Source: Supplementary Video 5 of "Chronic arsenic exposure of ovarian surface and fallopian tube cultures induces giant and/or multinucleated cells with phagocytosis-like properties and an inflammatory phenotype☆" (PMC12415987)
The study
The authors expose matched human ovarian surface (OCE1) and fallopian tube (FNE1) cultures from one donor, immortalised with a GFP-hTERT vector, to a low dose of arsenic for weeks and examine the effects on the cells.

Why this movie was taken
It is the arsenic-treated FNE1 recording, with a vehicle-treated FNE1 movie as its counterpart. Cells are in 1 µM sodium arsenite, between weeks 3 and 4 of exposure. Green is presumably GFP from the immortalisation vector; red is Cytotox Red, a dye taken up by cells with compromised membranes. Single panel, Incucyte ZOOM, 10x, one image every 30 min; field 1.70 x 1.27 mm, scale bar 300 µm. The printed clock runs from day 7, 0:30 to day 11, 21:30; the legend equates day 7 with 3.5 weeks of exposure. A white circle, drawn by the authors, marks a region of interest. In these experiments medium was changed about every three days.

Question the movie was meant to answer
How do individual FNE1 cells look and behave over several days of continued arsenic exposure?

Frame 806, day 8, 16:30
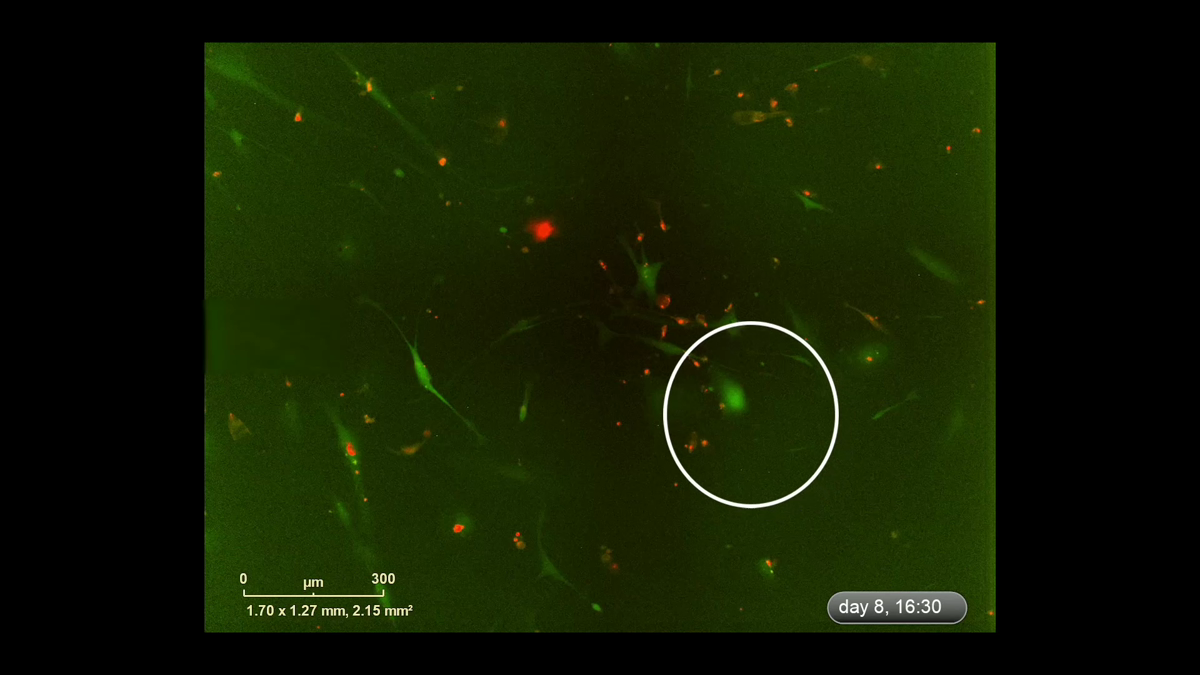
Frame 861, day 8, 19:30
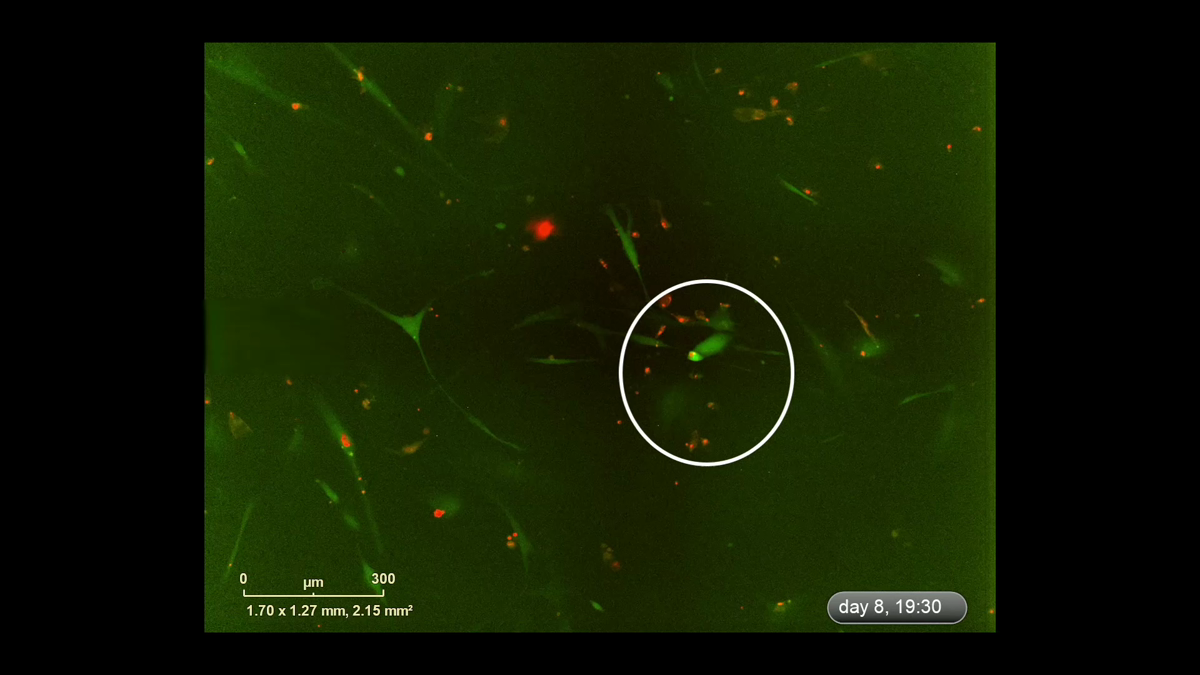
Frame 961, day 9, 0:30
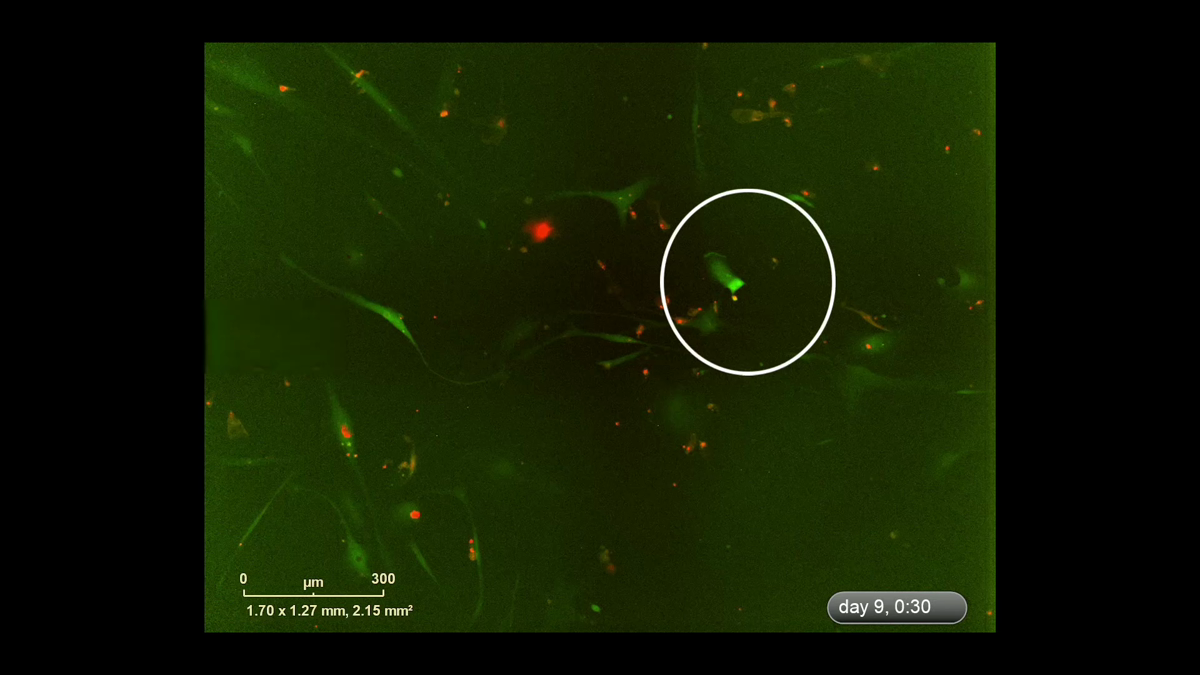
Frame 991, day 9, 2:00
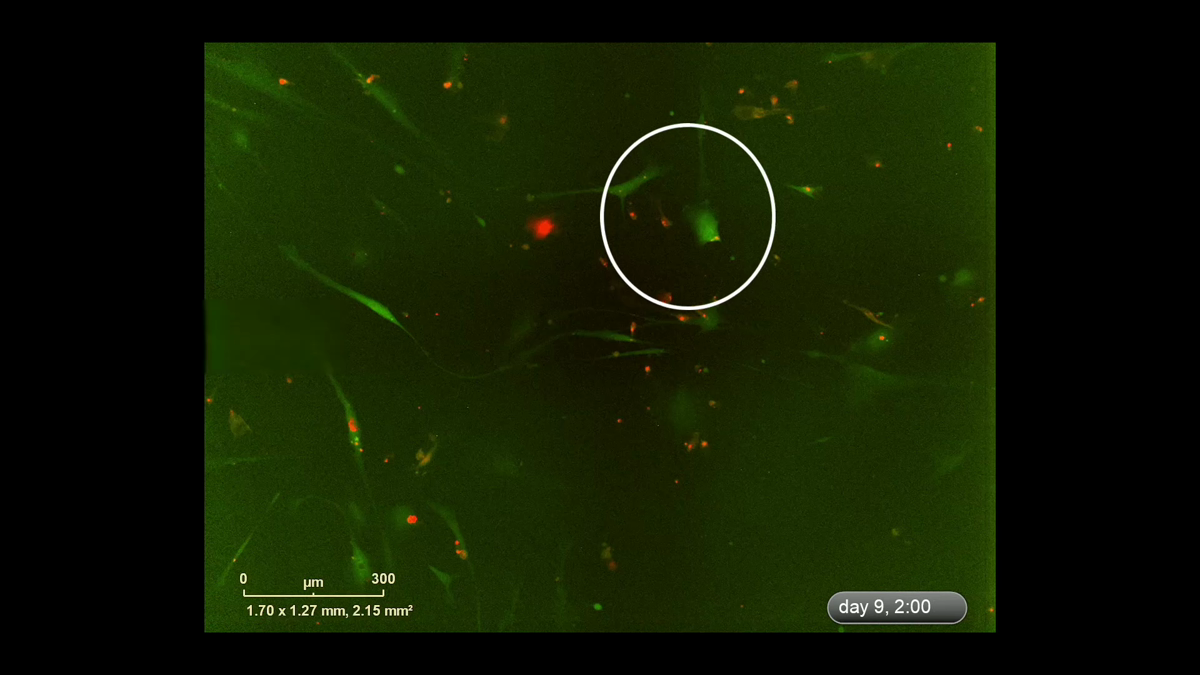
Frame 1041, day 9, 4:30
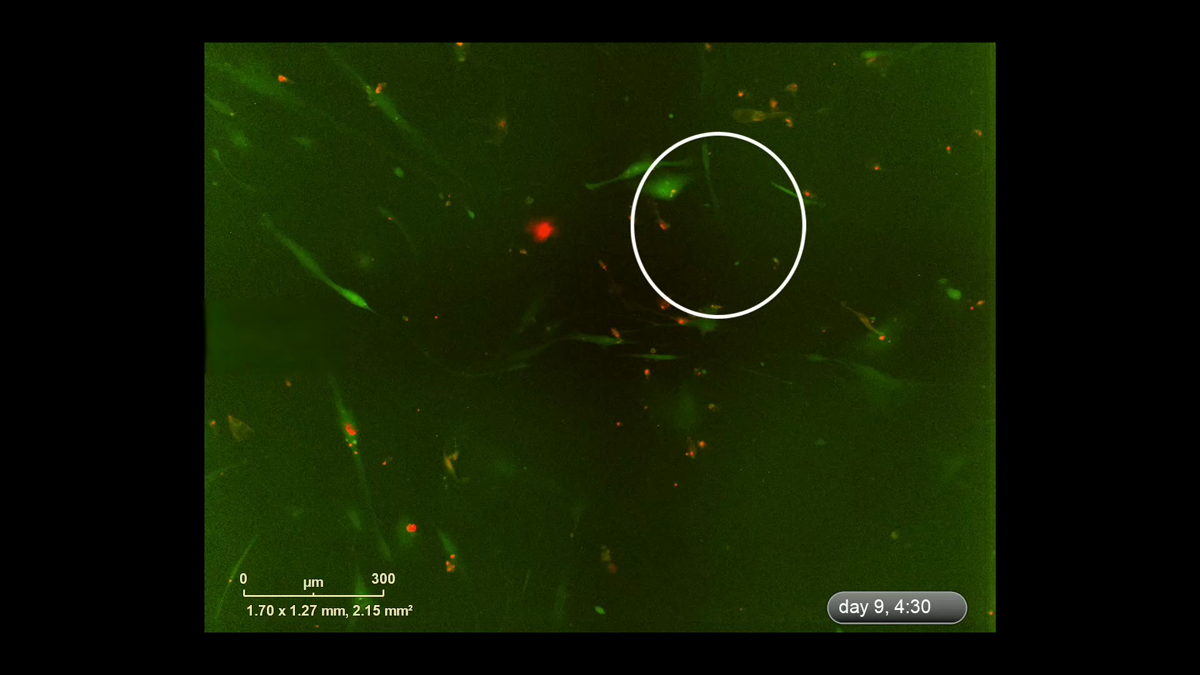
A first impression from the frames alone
A corpse towed on a thin strand gains GFP before it reaches the cell body. Seen: the corpse is Cytotox-positive before contact, appears as a gap in the cell's GFP at contact, then hangs outside the body on a strand with about twice its earlier GFP signal. It jumps about 90 µm as the strand shortens and finally lies over the cell. Inference: host cytoplasm may wrap the corpse at a distance and reel it in, a mode unlike simple phagocytic-cup uptake at the cell body. Alternatives are a sticky corpse on a retraction fibre with a smear of cytoplasm, or channel bleed-through.

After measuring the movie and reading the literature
Cell touches debris, trails it, then recovers it
In one event, an arsenic-treated fallopian-tube cell covered two pieces of dead-cell debris, trailed a ball of debris behind it on a thin thread for about five hours as it crawled away, and then met the ball again with its body.

In one event, the circled arsenic-treated FNE1 cell trails a dead-cell remnant on a thin GFP strand, and the strand is real. Whether the remnant is enclosed cannot be tested: the movie is 10x wide-field with no membrane or outside-only label. The reading that host cytoplasm wraps a corpse at a distance and reels it in is not supported, because the order is the reverse.

Before contact there are two bodies about 20 µm apart: a bright Cytotox-positive corpse with a faint GFP ghost, and a dimmer, greener companion. At tp83-85 (frames 831-859) the host body covers both, and two red spots sit in it. By tp86-87 there is one compact yellow ball at the margin. Core GFP rises from 38-54 to 94-98 during overlap and 173 at tp86, with core red at 142-181. Control corpses change by 0.70-1.36x.

The cell then moves up the field. The ball lags by up to about 43 µm for about five hours and rejoins at tp97. GFP is flat at tp91-95 (3,519-3,657). The '90 µm' jump measures about 58 µm.

How much GFP is the host's is uncertain. Against the main corpse alone the ball holds 1.7-2.4x; if the companion is included, 1.2-1.7x. Two results cut against simple merging: the ball has less red than both bodies together, and its G/R is 0.77-0.89 against 0.43-0.52 before. These favour some host GFP at the ball, but do not show a closed phagosome.

One result cuts against uptake as a requirement for towing. In Video 1 a slender, non-giant OCE1 cell carries a corpse on a side strand after contact, with no lasting GFP rise. In Video 5 the same circled cell's tail later sticks to a corpse, stretches and lets go. The full sequence was found in 0 of 3 other movies; the vehicle movie had no red objects in sampled frames and is no control.

The best account, about 60%, is uptake or partial uptake on contact with the body, followed by a laden tail that lags and retracts. Sticky, unswallowed debris on a retraction fibre is the main rival, about 27%. Red spots seen in the cell 13 h later (by eye) lean towards uptake.

The paper reports engulfment, but not towing in the passages read; Figs 3-7 were not opened as images. The nearest opened paper describes fly macrophages drawing debris in on filopods. What is left is one modest variation in timing. Outside-only corpse staining with a host membrane marker would decide.

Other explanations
1. Sticky, non-engulfed debris towed on a retraction fibre, with some smeared host cytoplasm or merged debris, about 27%. FOR: Video 1, 1 of 1; the same Video 5 cell's tail later sticks to a corpse, stretches and lets go (frames 1665-1817). AGAINST: G/R rise; red spots later seen in the cell (by eye).
2. The reader's reading, wrapping at a distance and reeling in, about 7%. FOR: a GFP strand joins ball and body; the gap closes. AGAINST: body contact and GFP rise come first.
3. Bleed-through, focus or display change, about 3%. AGAINST: steady core red and control corpses at 0.70-1.36x. A very local focus change at the ball is not excluded.
4. The ball is a host bleb or fragment, about 3%. AGAINST: the red core is followed image by image through contact.

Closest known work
Nearest, PMC7262594 (opened, passages): Drosophila macrophages have a filopodial mode that reaches out and draws debris back into the cell. Same: debris moves to the cell on a thin process. Differs: professional phagocyte, and the process is extended to the target; here the strand appears after body contact. Left as new: only the order (body contact, hours of trailing, return) in one non-professional cell.
PMC6695441 (opened, passages): 21 normal tissue cell lines engulf dead cells. Same: non-professional uptake. Differs: no towing in the passages read.
PMC9632905 (opened, passages): chemotherapy-induced senescent tumour cells overtop and engulf neighbours. Same: stressed non-professional engulfers. Differs: proliferating prey; no towing in the passages read.
PMC10397319, PMC9786993 (abstracts only): retraction fibres trail behind migrating cells. Differs: no corpse cargo.
PMC4669715 (abstract only): tethering receptors hold apoptotic cells.

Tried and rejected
Rejected: red bleed-through and field-wide gain, focus or bleaching changes; GFP accumulation along the strand (flat at tp91-95). Not settled: whether all of the companion is in the ball (red shortfall). Discarded data: first two-body box sums, contaminated by host glow and a neighbouring process; the a check position at tp99, off the corpse; Video 1 rows 688, 748 and 928, which include the drawn circle, and 718, where corpse and host cell overlap.

